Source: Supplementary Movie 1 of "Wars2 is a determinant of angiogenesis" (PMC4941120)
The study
The authors ask whether Wars2, which encodes the mitochondrial tryptophanyl-tRNA synthetase, has a role in blood vessel formation. They use rats, cultured human endothelial cells and zebrafish embryos; in zebrafish, wars2 is knocked down with a translation-blocking morpholino injected at the one-cell stage.

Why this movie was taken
It is the control, close-up view of trunk vessels, for comparison with matching movies of embryos given 0.5 or 1 ng wars2 morpholino. The embryo is Tg(flk:EGFP), so endothelial cells are fluorescent (shown here in greyscale, a single panel). The caption says only "control"; elsewhere in the paper controls received a non-targeting morpholino, but this is not stated for the movie. Embryos were lightly anaesthetised, embedded in 0.5% low-melt agarose and filmed by automated fluorescence microscopy, starting at 20 h post fertilization. There are 55 frames; frame interval, end time, scale and orientation are not given. The paper's trunk vessel analysis concerns intersegmental vessels (ISVs) and dorsal longitudinal anastomotic vessels (DLAVs).

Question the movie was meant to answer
How does the trunk vessel pattern change over time in a control embryo?

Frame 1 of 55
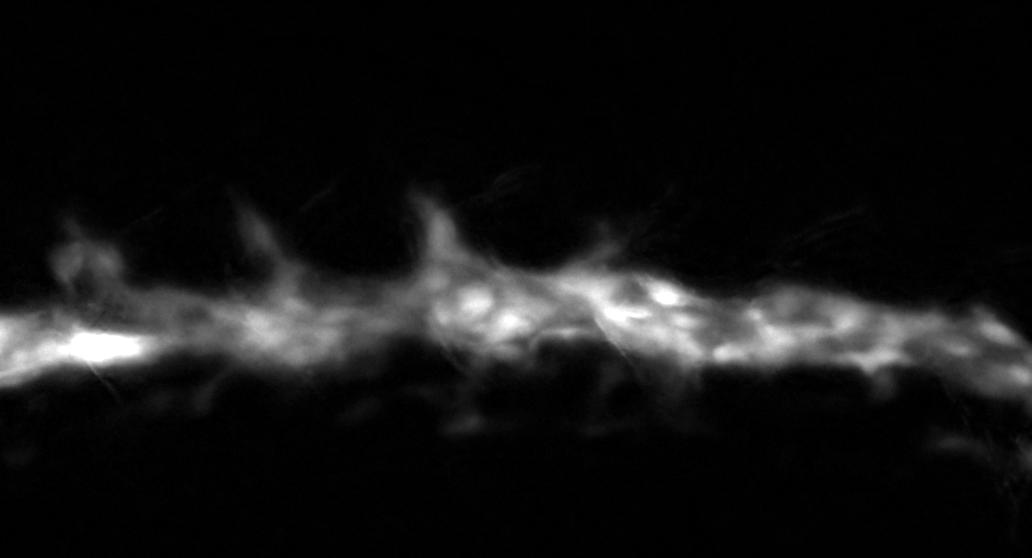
The zebrafish trunk is just beginning to build its segmental vessels. EGFP under the flk promoter (flk encodes a VEGF receptor) marks the endothelial cells, most of them packed into an axial cord that should contain the forming dorsal aorta and cardinal vein. In other zebrafish work, VEGF from the somites draws cells out of the aorta near each somite boundary. Notch signalling limits how many become migratory tip cells, while stalk cells follow and divide. These intersegmental sprouts climb to the roof of the neural tube, branch along the body axis and join their neighbours as the DLAV.

Four short sprouts already rise from the cord at roughly segmental spacing, the longest tapering like a tip cell and the fourth still a faint bud. Beyond it the cord's dorsal edge is unbroken, so that end is probably posterior, because sprouting normally spreads from head to tail. The cord is a patchwork of bright and dim areas, with aorta and vein not separable and no continuous lumen evident. Faint processes on its ventral side may belong to venous cells.

Wars2 charges the tryptophan tRNA needed to make respiratory-chain proteins in mitochondria. This control sets the normal pace and pattern of growth against which its loss can be judged.

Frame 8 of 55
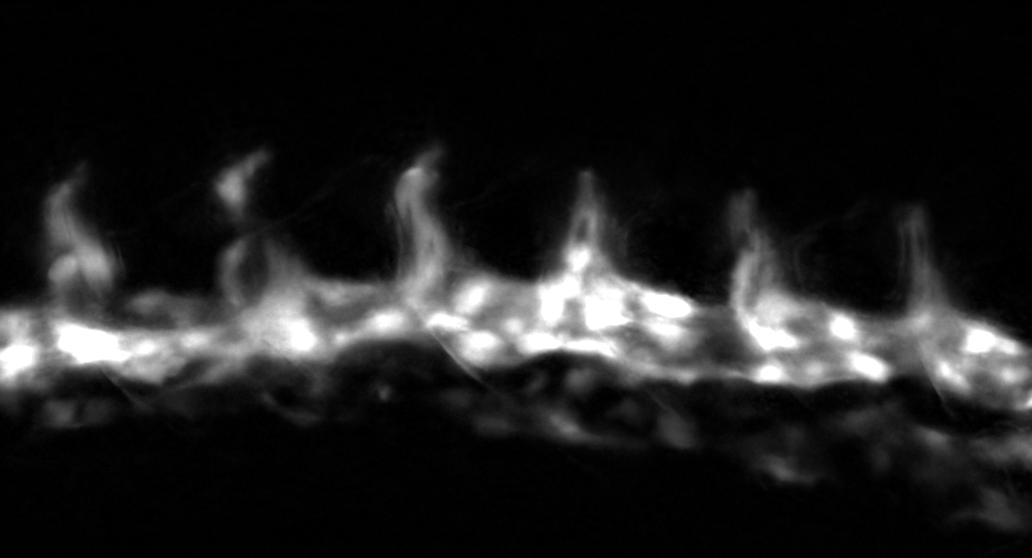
The trunk has moved from starting its sprouts to extending a segmental row of them. The fourth bud became a tall spike early in the interval. Two more sprouts then emerged beyond it almost together, leaving six, and their late start supports the head-to-tail reading. The fourth sprout's tip gained little height after its early surge, and the second and third also slowed, while the newest two kept climbing. The older tips may be pausing near the horizontal myoseptum, as known in zebrafish, though no landmark is visible here.

In the second sprout, two strands part around a gap near the base, and a bright mass sits high above a thin neck, probably the tip cell's body moving out ahead of its trailing cells. The fifth rises from a forked foot, a bright strand beside a dimmer one. A bright mass also appears at the fourth sprout's base, perhaps a follower cell entering. The paired strands and dark slits could be gaps between followers, early lumens, or left and right sprouts seen through one another. No tips have joined, so the DLAV has not begun.

Beneath the cord, more dim cells now form a loose, shifting layer. They may be venous cells separating from the future aorta, but other weakly labelled cells are possible.

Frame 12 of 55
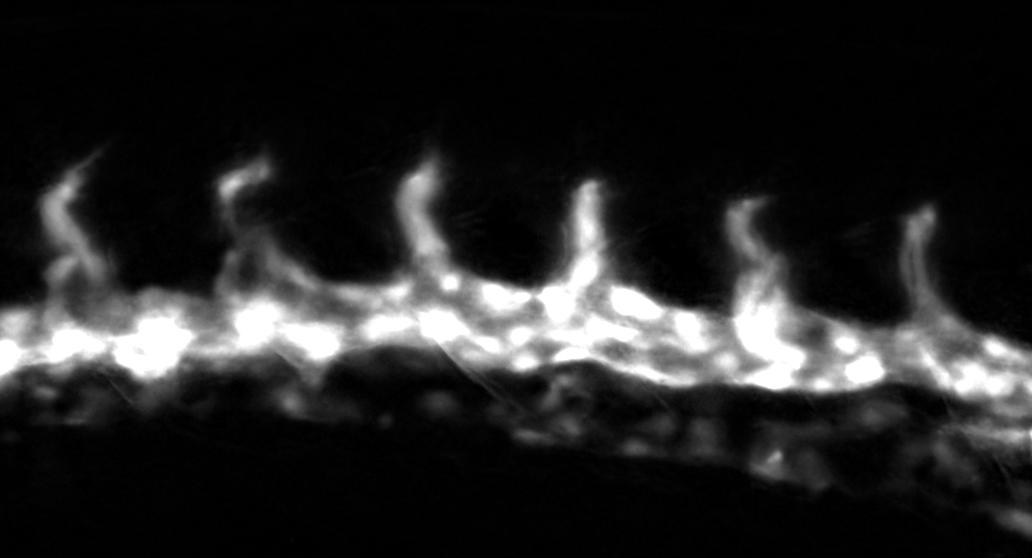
The intersegmental sprouts have largely stopped climbing, and most are bending along their paths while the fourth and sixth stay nearly straight. The fifth and sixth, still rising earlier, have now slowed too, leaving all six at broadly similar heights above the cord. This fits a shared brake at the horizontal myoseptum, although no landmark shows it. In other zebrafish work, Sema3a from the somites acts through PlexinD1 to confine these vessels to their paths (PMC8412281); whether it also sets the pause is a guess.

The first sprout's tip cell reaches out a thin process, probably a filopodium or leading protrusion, and the second and fifth turn their tips posteriorly. Their forward-pointing bends resemble the chevron of somite boundaries, further supporting the head-to-tail reading.

The fourth sprout's basal mass lengthens upward as its shaft brightens, strengthening the case for a follower cell entering. Its slit disappears, so that gap was probably not a stable lumen. The bright strand at the fifth sprout's foot also swells, either a follower or the partner sprout of the other side, although EGFP accumulation could contribute.

Cord cells keep rearranging, and the ventral layer remains loose. Neighbouring sprouts remain unconnected.

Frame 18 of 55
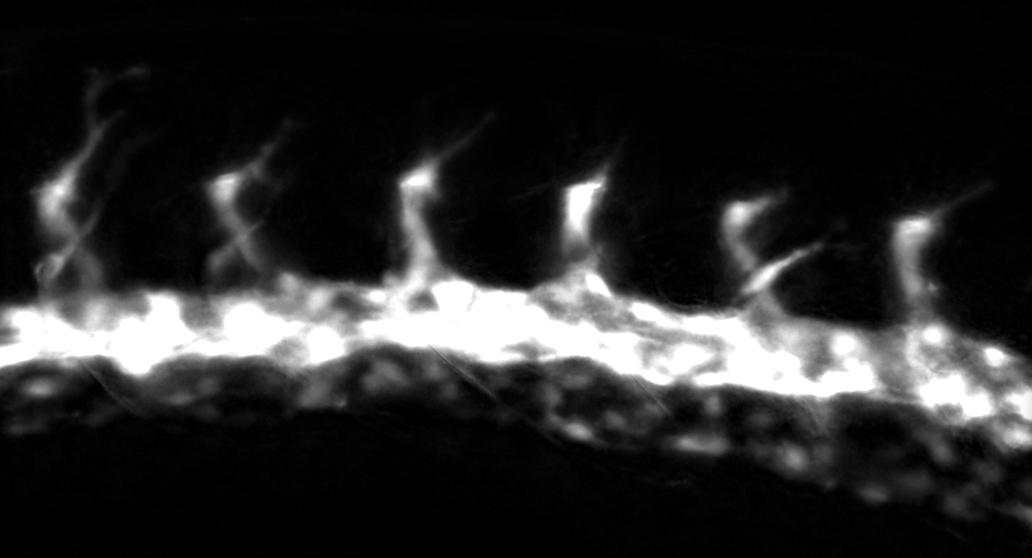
The tip cells are resuming their climb, sending thin leading processes past the level where they stalled. The first sprout is furthest ahead: its process lengthens slowly, then surges late in the interval to stand about half as high again above the cord and turns posteriorly at the top, probably at the neural tube roof where the DLAV will form. The third sprout extends an oblique process midway through, and the fourth and sixth follow. Bright cell bodies mostly stay at the bends, so protrusion leads and bodies lag. This fits a temporary brake, with the anterior sprout released first.

The fifth sprout's basal mass became a tapered cell with its own posterior-pointing process, diverging from the original shaft. It therefore looks less like a follower and more like the tip cell of the opposite-side sprout, since these vessels form in left–right pairs. The first and second sprouts also gain crossed strands, each with a thin second process, which fits such overlap.

The cord brightens, probably through EGFP accumulation, and the ventral layer fills with more dim cells. Neighbouring sprouts remain unjoined.

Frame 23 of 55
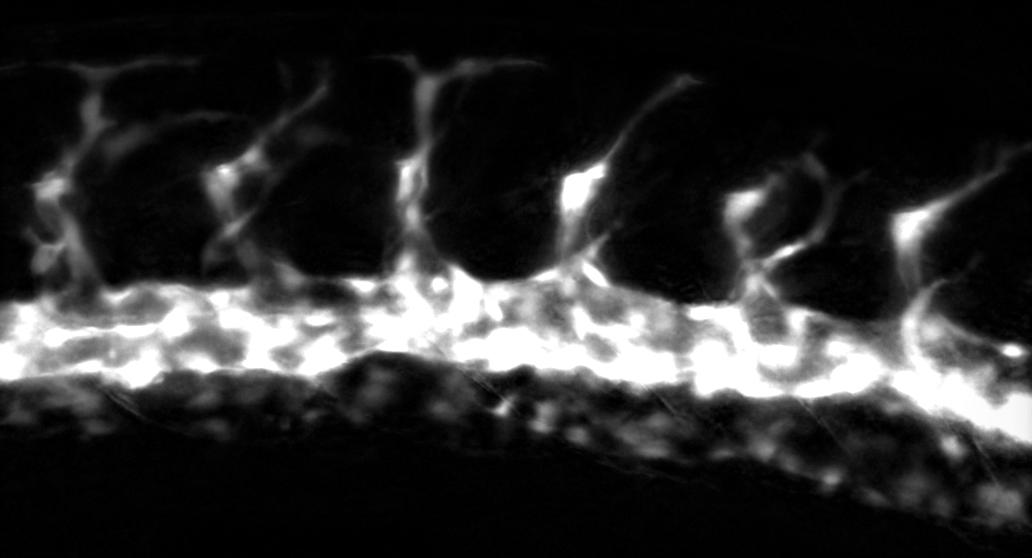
The leading sprouts have reached the dorsal roof and are starting the DLAV. The first sprout's tip extends its posterior arm and then adds an anterior one. The third climbs rapidly, overtakes the second and forks into the same T shape. Release from the pause therefore does not strictly follow head-to-tail order, and local differences in guidance or tip-cell readiness probably matter. The fourth and sixth tips lengthen with bright bodies still at the bend. Arms of neighbouring sprouts have not met.

Second strands are advancing too. One beside the first sprout moves a cell body upward and sends a long process posteriorly, while the fifth's second strand arches past its stalled partner. New processes appear at the bases of the fourth and sixth. This favours opposite-side partners growing out of step, though followers remain possible.

The anterior cord resolves into bright walls around elongated dark spaces that persist across frames. Its cells may be flattening around an opening aortic or venous lumen, but no flow is demonstrated.

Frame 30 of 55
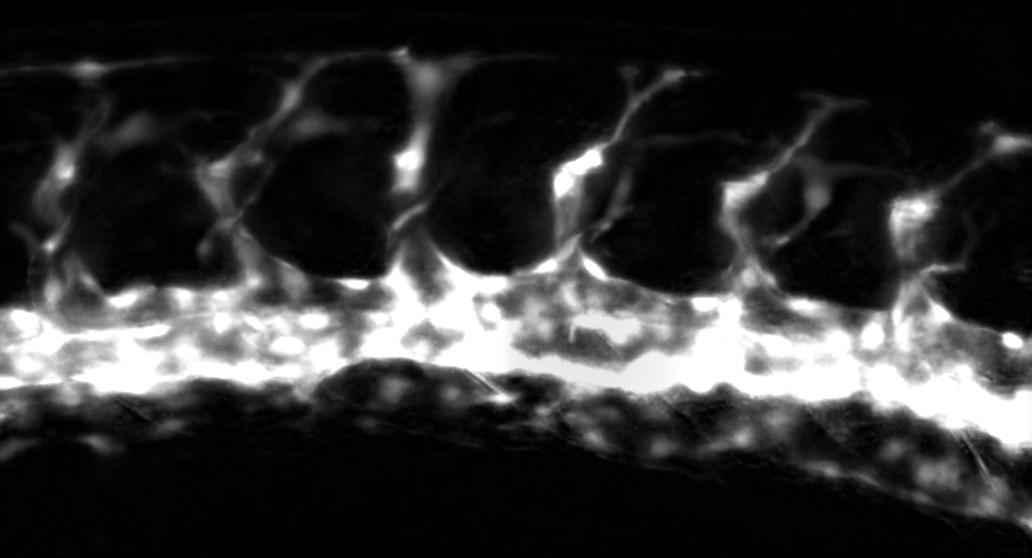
The sprouts are now converting into a connected network. The second sprout's tip reaches the dorsal roof late and extends posteriorly to meet the third's anterior arm, the first apparent contact between neighbours and so the likely first DLAV link. Overlap at different depths is possible, and fusion would need junctions that EGFP cannot show. The first sprout's posterior arm stretches toward the second but does not clearly meet it.

The third stem briefly carries two compact bodies, one above the other, before they become one bright mass with a thin strand below. In other zebrafish work, the leading cell often divides at the myoseptum and one daughter goes on to the roof (PMC8412281); here, division and two cells regrouping look alike.

The fourth tip forks at the roof. The fifth's original tip, stalled earlier, climbs past its second strand and forms a small T, so its pause was temporary. A bright mass appears near the sixth's leading tip while another stays at the bend, perhaps cell material moving forward or a division.

Second strands keep to a level below the roof. The fourth's lengthens steadily, then its body rises from the base, sending a long process toward the fifth. Independent paths further favour left–right partners.

Beneath the fourth sprout, a dark space between bright cord walls widens, possibly a lumen opening, though still without evidence of flow.

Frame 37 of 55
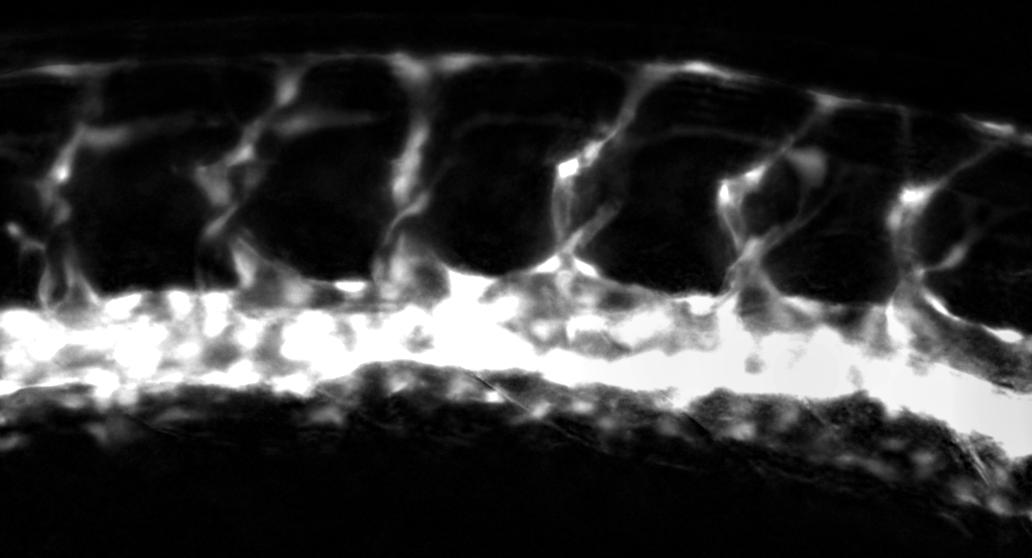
The separate sprouts are becoming one roof-level vessel, as DLAV links spread tailward from the second and third sprouts. The third's posterior arm comes down to meet the fourth, the fourth's then reaches the fifth, and the fifth's extends toward the sixth, though overlap could mimic some of these contacts. The anterior link lags: the first sprout's posterior arm runs past the second's anterior arm midway through, but only a faint thread joins them by the end.

Below the roof, the second strands' posterior processes are lining up from the first sprout to beyond the fifth. They look less like laggards than like the opposite-side DLAV, seen lower because the embryo is tilted.

Behind the tips, the stems are remodelling. The third sprout's compact cell body briefly looks double and then stretches into a more even stem, and the sixth's rounds up sharply before elongating again. Both fit division, but no separating daughters can be followed. The fourth's neck now shows paired walls, either an opening lumen or two thin cells side by side.

In the cord, several dark spaces shrink or disappear as the signal saturates, weakening the lumen reading there. An oval hollow at the third sprout's base persists; it could be a lumen or a gap between two strand feet.

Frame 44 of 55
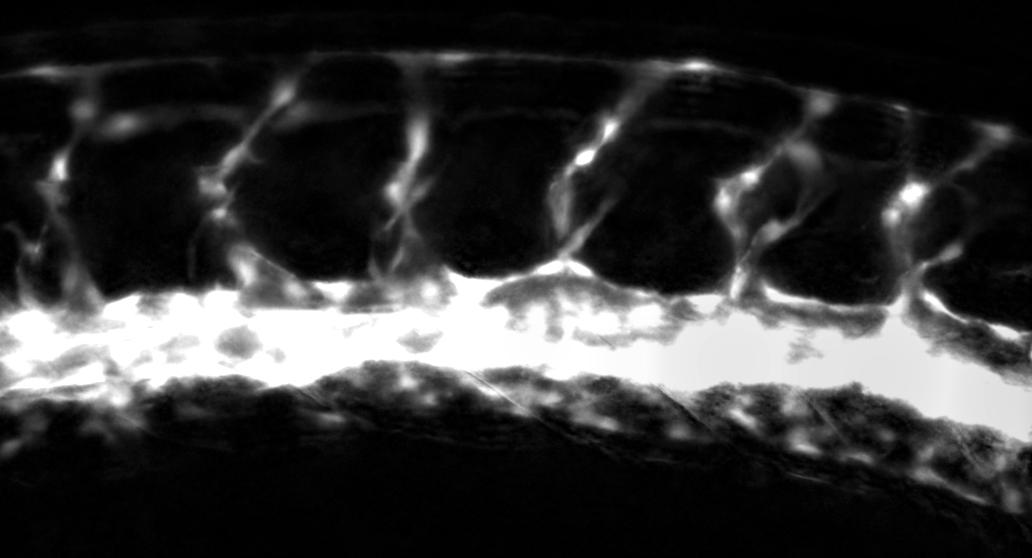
The trunk is switching from outgrowth to remodelling. In the fourth sprout, bright cell material leaves the bend and separates into two bodies along the stem, consistent with division or two cells spacing out; the upper one climbs toward the roof. A mass rises from the fifth's base into its second strand, making a follower likely there.

The DLAV is continuous from the second sprout to the sixth, but not ahead of the second. The first sprout's roof arm now ends short and begins to hook ventrally, so this contact may be failing or turning elsewhere. The second strands' processes meanwhile brighten into a clearer parallel line below the roof, strengthening the opposite-side reading.

Along the cord's dorsal edge, narrow dim spaces lie under a thin, smooth endothelial roof, in an arch below the fourth sprout and in patches between the fifth and sixth. They could be the aorta's lumen opening beneath flattened cells. But saturation is spreading up from below and would leave a similar rim unmasked, so this is a weak inference, and no flow is shown. A bright cell body enters the hollow at the third sprout's base, so that space was not a clear lumen.

A short branched process standing beside the first stem and a bright body at the second stem's posterior foot are now conspicuous.

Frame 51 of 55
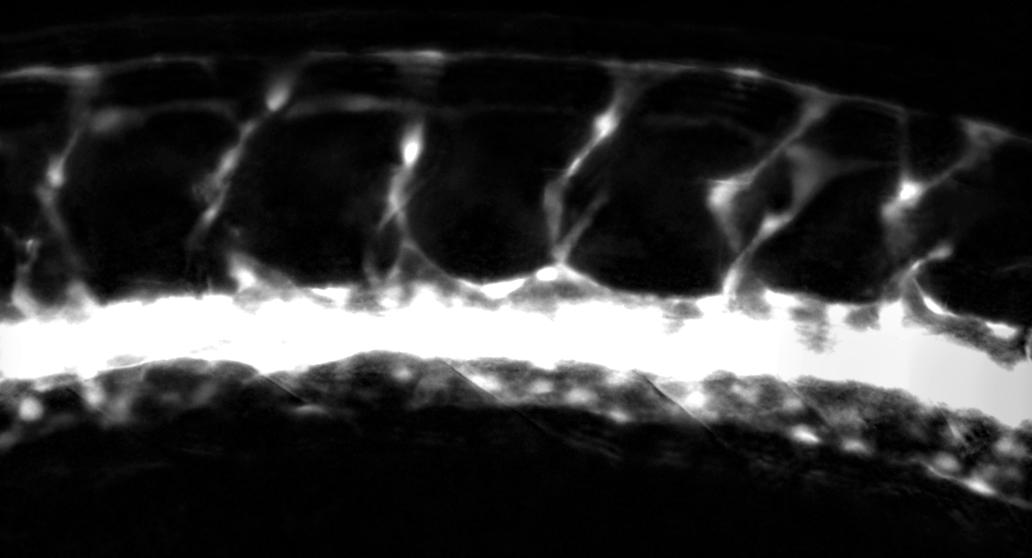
The network is consolidating: no new sprouts appear, and the cells already in place are stretching into smoother stems. The second sprout changes most. Its ragged cell mass at the old bend thins gradually and feeds into a straighter, more even strand, probably as its cells elongate along one another. Its posterior foot is left behind as a bright body on the cord, with only scattered fragments between it and the stem. In other zebrafish ISVs, cell overlap and junction rearrangement help build a continuous tube, but no lumen is resolved here. The fourth's lower cell body likewise flattens into the stem, while its upper one nears the roof.

The sixth tip broadens where it meets the DLAV, strengthening that link. The first sprout's roof arm instead bends further down toward the lower line, leaving only a faint thread to the second's roof arm. The fifth's second strand spreads into a three-cornered cell with a posterior arm, resembling a T-branch on its own, lower roof line and supporting the opposite-side reading.

Between the third and fourth bases, the cord's dorsal wall now hangs as a smooth curve, perhaps under tension from the sprouts. The dim spaces between the fifth and sixth break into patches, although the arched one under the fourth persists. Anterior spaces vanish into saturation, so lumen loss cannot be inferred.

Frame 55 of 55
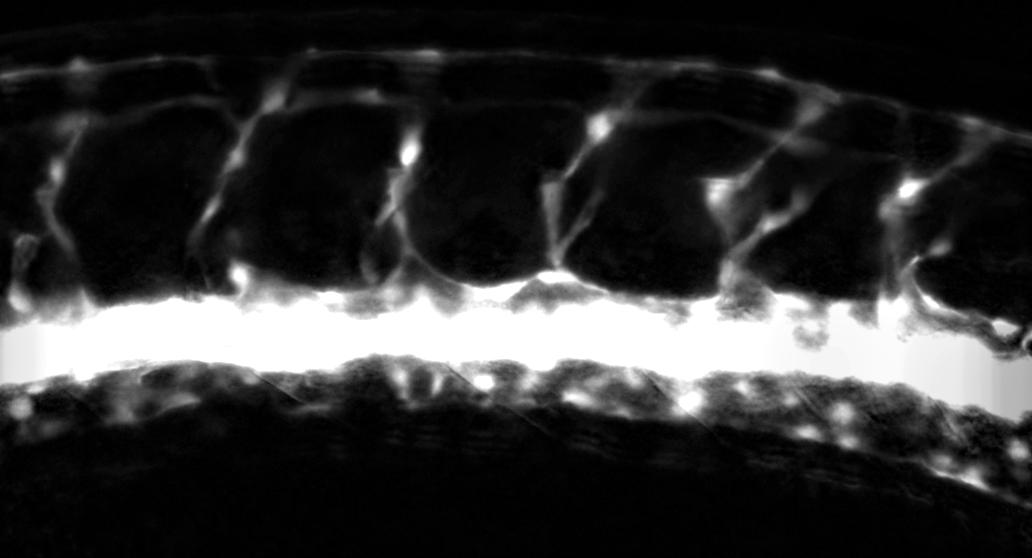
The second roof-level line is becoming a continuous vessel. Beside the first sprout, a diffuse cell mass thins into an arched strand reaching the second. Beyond the fourth, the line sharpens past the fifth as the three-cornered cell there flattens, probably spreading its body into the connection. Two such lines now run along the trunk, strengthening the left–right DLAV reading, though depth is not resolved. They are not fully separate: the first sprout's roof arm has dropped to the lower line beside the second stem, and ahead of the second sprout the upper line is only a faint thread.

The second sprout loses its last ragged material, leaving an even stem with spaced cell bodies. The lower ends of the first two stems fade just above the cord, and both have a short body standing beside them. These bodies predate the interval. The first loses its fine projections, rounds its tip and no longer touches the stem; the second gathers into a compact mound. They could be stalled partners, feet left behind by remodelling, or secondary sprouts, whose arrival in other zebrafish work can be followed by loss of a stem's aortic connection (PMC6737902). Fading could also be loss of focus.

Beneath the third sprout, ventral cells border small gaps; their identity remains uncertain. This control therefore ends with an intersegmental–DLAV framework connected almost throughout, but without demonstrated flow.

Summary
Endothelial cells in this control embryo build a segmental vessel network by collective migration. In other zebrafish work, VEGF draws tip cells from the dorsal aorta, Notch limits their number and followers supply the stem. Filming began at 20 h post fertilization; without a frame interval, later times are frame numbers. The companion low-magnification control shows the same embryo and confirms that the first sprout lies toward the head.

Four sprouts stood on the axial cord at frame 1 and six by frame 8, the last two appearing almost together. All six levelled off at similar heights by frame 12, probably at the horizontal myoseptum. Climbing resumed by frame 18, thin processes leading cell bodies. The first and third tips formed T-shaped branches at the dorsal roof by frame 23. The second and third appeared to touch by frame 28, and by about frame 37 a DLAV ran from the second sprout to the sixth. The link between the first and second stayed a faint thread, and the first's arm later turned down to a second, probably opposite-side, roof line. That line was lining up by frame 37 and strengthened to frame 55 as the stems smoothed. EGFP saturation hid most of the cord's later changes, leaving aortic and venous lumens unresolved.

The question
The movie clearly answers how this embryo's trunk pattern changes: a cord with short buds becomes a regular ISV row linked dorsally by the DLAV. Frames 1–8 show sprouting, 12 the pause, 18–23 renewed climbing and branching, 26–37 linkage, and 38–55 remodelling. Sprouting runs broadly head to tail. Linkage starts between the second and third sprouts and spreads tailward, but the most anterior link in view stays incomplete, so even a control can have a local DLAV gap.

It answers vessel maturation only partly. Apparent contacts could be overlap at different depths, and neither perfused lumens nor flow is demonstrated. The absolute pace is unknown, and one control cannot show normal variation or any Wars2 effect; that needs the morphant movies and replicates.

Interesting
1. The third tip overtook the second after the shared stall (frames 18–20), while the fifth released late. Local guidance or tip-cell readiness may set release. The order is clear, the cause unknown. Tracking tips alongside a somite-boundary marker, with plexinD1 reduced, would test guidance.

2. Second strands advanced out of step with the first set and formed a lower roof line (frames 18–55), which the first sprout's roof arm finally joined. Left and right partners may grow independently, so a tilted view could mimic delayed growth, and partners may cross-connect. I am fairly confident they are opposite-side vessels, less so of the crossing. Three-dimensional light-sheet imaging would settle this.

3. Short bodies stood on the cord beside the first stem (from about frame 29) and the second (from about frame 43), and both stems' feet were faint by frame 55. They could be stalled partners, feet left behind as stems remodel, or venous secondary sprouts, which in other work can be followed by loss of a stem's aortic connection (PMC6737902). The companion view runs longer and shows the second stem reaching the cord later, so its faint foot need not mean lasting detachment. My confidence is low. Longer imaging with arterial, venous and junction markers, plus photoconversion of single cells, would distinguish these.

